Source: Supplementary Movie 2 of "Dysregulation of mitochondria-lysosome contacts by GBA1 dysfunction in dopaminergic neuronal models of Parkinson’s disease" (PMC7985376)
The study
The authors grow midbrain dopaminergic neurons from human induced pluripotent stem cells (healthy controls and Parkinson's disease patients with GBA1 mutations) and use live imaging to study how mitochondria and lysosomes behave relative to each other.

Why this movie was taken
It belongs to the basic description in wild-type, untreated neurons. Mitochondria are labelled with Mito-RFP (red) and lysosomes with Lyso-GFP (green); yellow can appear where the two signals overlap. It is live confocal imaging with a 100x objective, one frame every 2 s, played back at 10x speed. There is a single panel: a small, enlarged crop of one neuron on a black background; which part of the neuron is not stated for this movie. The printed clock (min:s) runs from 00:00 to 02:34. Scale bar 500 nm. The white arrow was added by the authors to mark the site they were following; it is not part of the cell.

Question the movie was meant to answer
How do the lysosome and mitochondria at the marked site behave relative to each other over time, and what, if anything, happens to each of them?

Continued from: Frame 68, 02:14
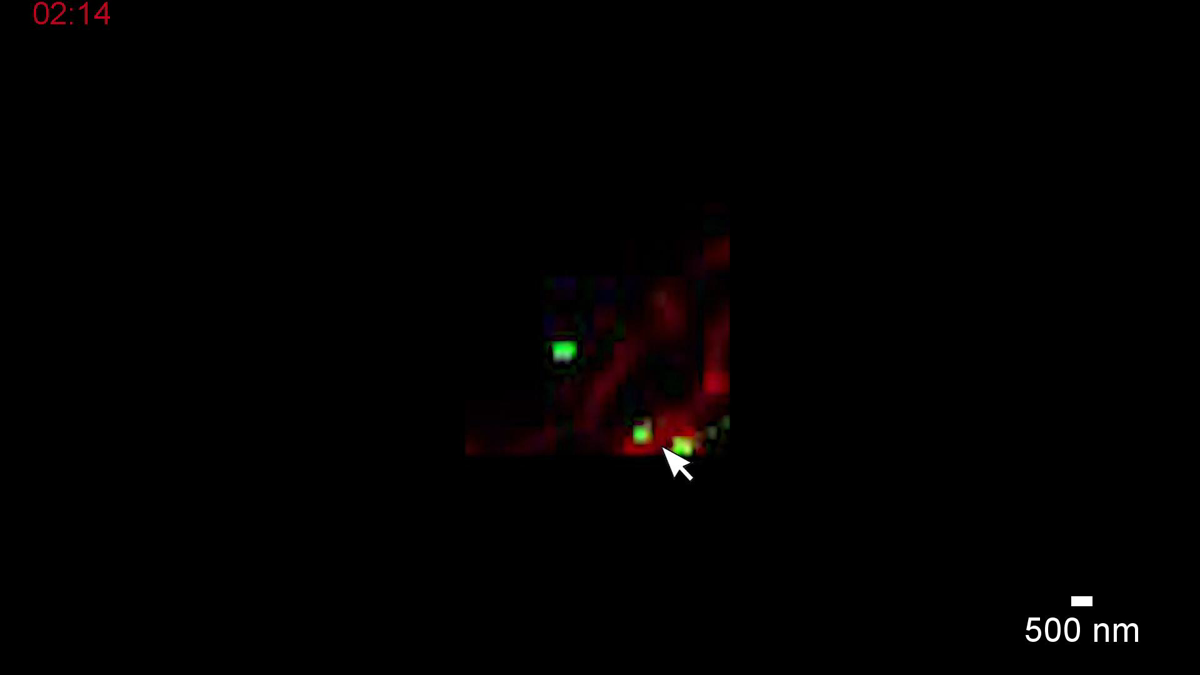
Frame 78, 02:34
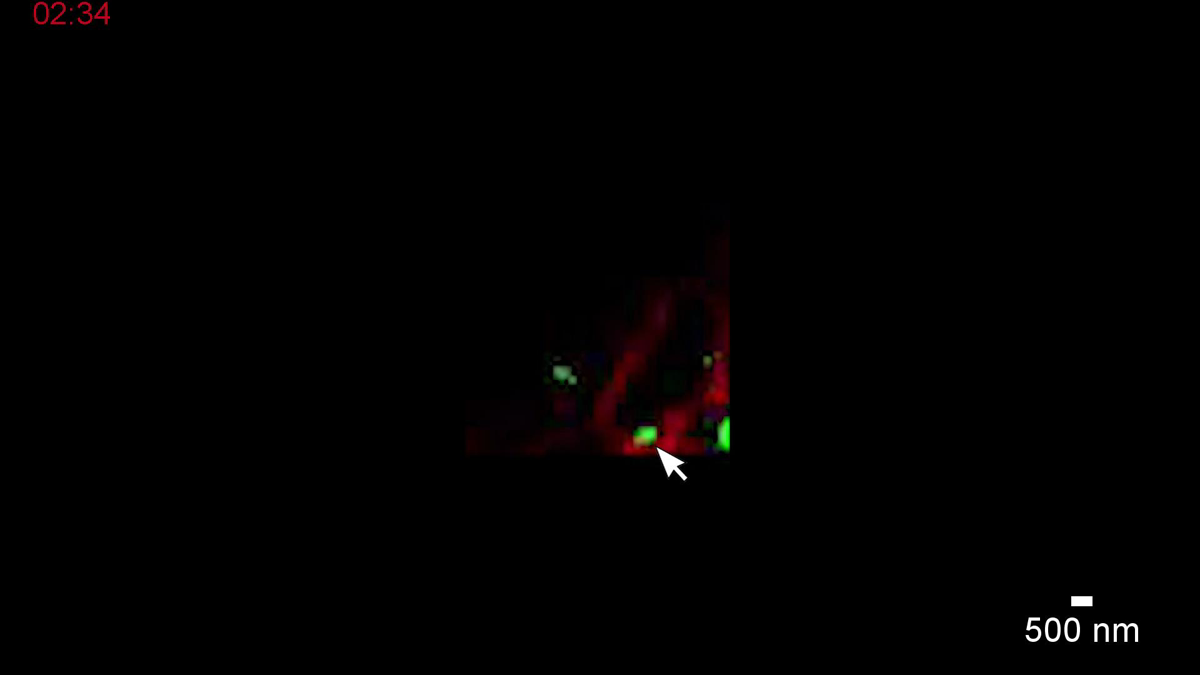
The marked lysosome ends the movie still docked: it wanders only within about 0.4 µm on the tubule over these 20 s, so its second partnership has lasted about a minute. A re-formed tether fits best, although a lysosome near the neighbouring shaft, without visible Mito-RFP beside it, also barely moves until at least 02:30, so stillness alone does not prove tethering.

Other encounters are short. The second lysosome vacates the tubule by 02:18. Another apparently wanders off, reverses and covers about 2 µm by 02:28 (at least 0.5 µm/s, motor-driven), pauses almost touching the marked one through 02:30, and is gone by 02:32. The marked lysosome does not clearly enlarge, so a visit is likelier than a merger.

Its Mito-RFP overlap rises and falls without the lysosome growing, while the tubule persists on both sides. The neighbouring shaft looks continuous by 02:30, so if it divided at 01:00 its parts have since met or rejoined. Across the movie, then, the pair docks, separates and redocks, mitochondrial uptake is not shown, and the best sign of fission remains the break beside the lysosome at 01:00.

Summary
In this wild-type neuron, motor-driven lysosomes move among mitochondrial tubules, stopping beside some and leaving again. The marked lysosome sits against a tubule tip from 00:00 to 00:24, leaves by 00:26, and is about 2 µm away by 00:28. It then shuttles along the neighbouring mitochondrion, reversing by 00:40, 00:52 and 01:00 in runs of about 0.5–1 µm/s, which fits switching between kinesin and dynein. At 00:54–00:58 it sits at the tip of a mitochondrial stalk that reaches the far-end mitochondrion; by 01:00 the stalk is interrupted with the lysosome beside the gap, the movie's best sign of mitochondrial division. The lysosome draws back, creeps onto the original tubule by 01:32 and stays until 02:34, wandering only about 0.4 µm over the last 20 s. A re-formed tether would explain this; in other cells, Rab7-GTP supports tethering and its hydrolysis allows release, but neither was imaged here. Other lysosomes keep travelling, so transport has not stopped generally. Close contact could allow exchange of lipid or calcium without degrading the mitochondrion, but no exchange was measured.

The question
The pair stays together for at least 24 s (00:00–00:24), separates (00:26–00:28), and reunites for about 62 s (01:32–02:34), assuming the marked lysosome is the same one throughout. The lysosome stays small and mostly round, and its Mito-RFP overlap rises and falls without growth, arguing against engulfment. The mitochondrion probably divides where the lysosome sits. The authors' legend presents the movie as a lysosome marking a site of mitochondrial division, without giving the time. The clearest candidate is 01:00: the weakest signal along the stalk falls by about half, a stem stays on the far-end piece, the other side retracts with the lysosome, and the gap lasts through 01:12. A weaker candidate is 00:22, when the neighbouring mitochondrion parts from the lysosome-capped tubule tip. Neither is proof: weak signal bridges the later gap at 01:14 and the shaft looks continuous by 02:30, so touching, rejoining or a link out of focus remain possible. Nor can confocal resolution show a molecular tether, because it cannot separate a 10 nm gap from close neighbours.

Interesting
First, a Mito-RFP strand appears with the lysosome's outward run (00:52), a stalk follows (00:56), the stalk breaks (01:00) and the strand then shortens (01:00–01:06). The lysosome may pull out a mitochondrial tubule until tension helps it divide. Elsewhere, pulling force drives fission of thin mitochondrial tails (PMC10998583), and lysosomes marked 43 of 73 divisions in HeLa cells (PMC8429648). Confidence is moderate for division and low for pulling as its cause. Fast volumetric imaging with labelled Drp1 and ER, with kinesin-1 or dynein acutely inhibited, would test it.

Second, the lysosome returns to the same mitochondrion after about a minute away. That site could carry tethering factors, or the microtubule track may simply lead back. Confidence is low from one event. Many tracked pairs, compared with randomised positions and with TBC1D15 or Rab7 mutants, would show whether return exceeds chance.

Third, another lysosome stays put yet stretched at 01:14–01:16, is rounder at 01:20 and elongated again by 01:24–01:26. It may be under varying tension between a motor and an anchor, or be two overlapping lysosomes. Confidence is low. Faster imaging with labelled microtubules and sparse photoactivated lysosomes could distinguish these.

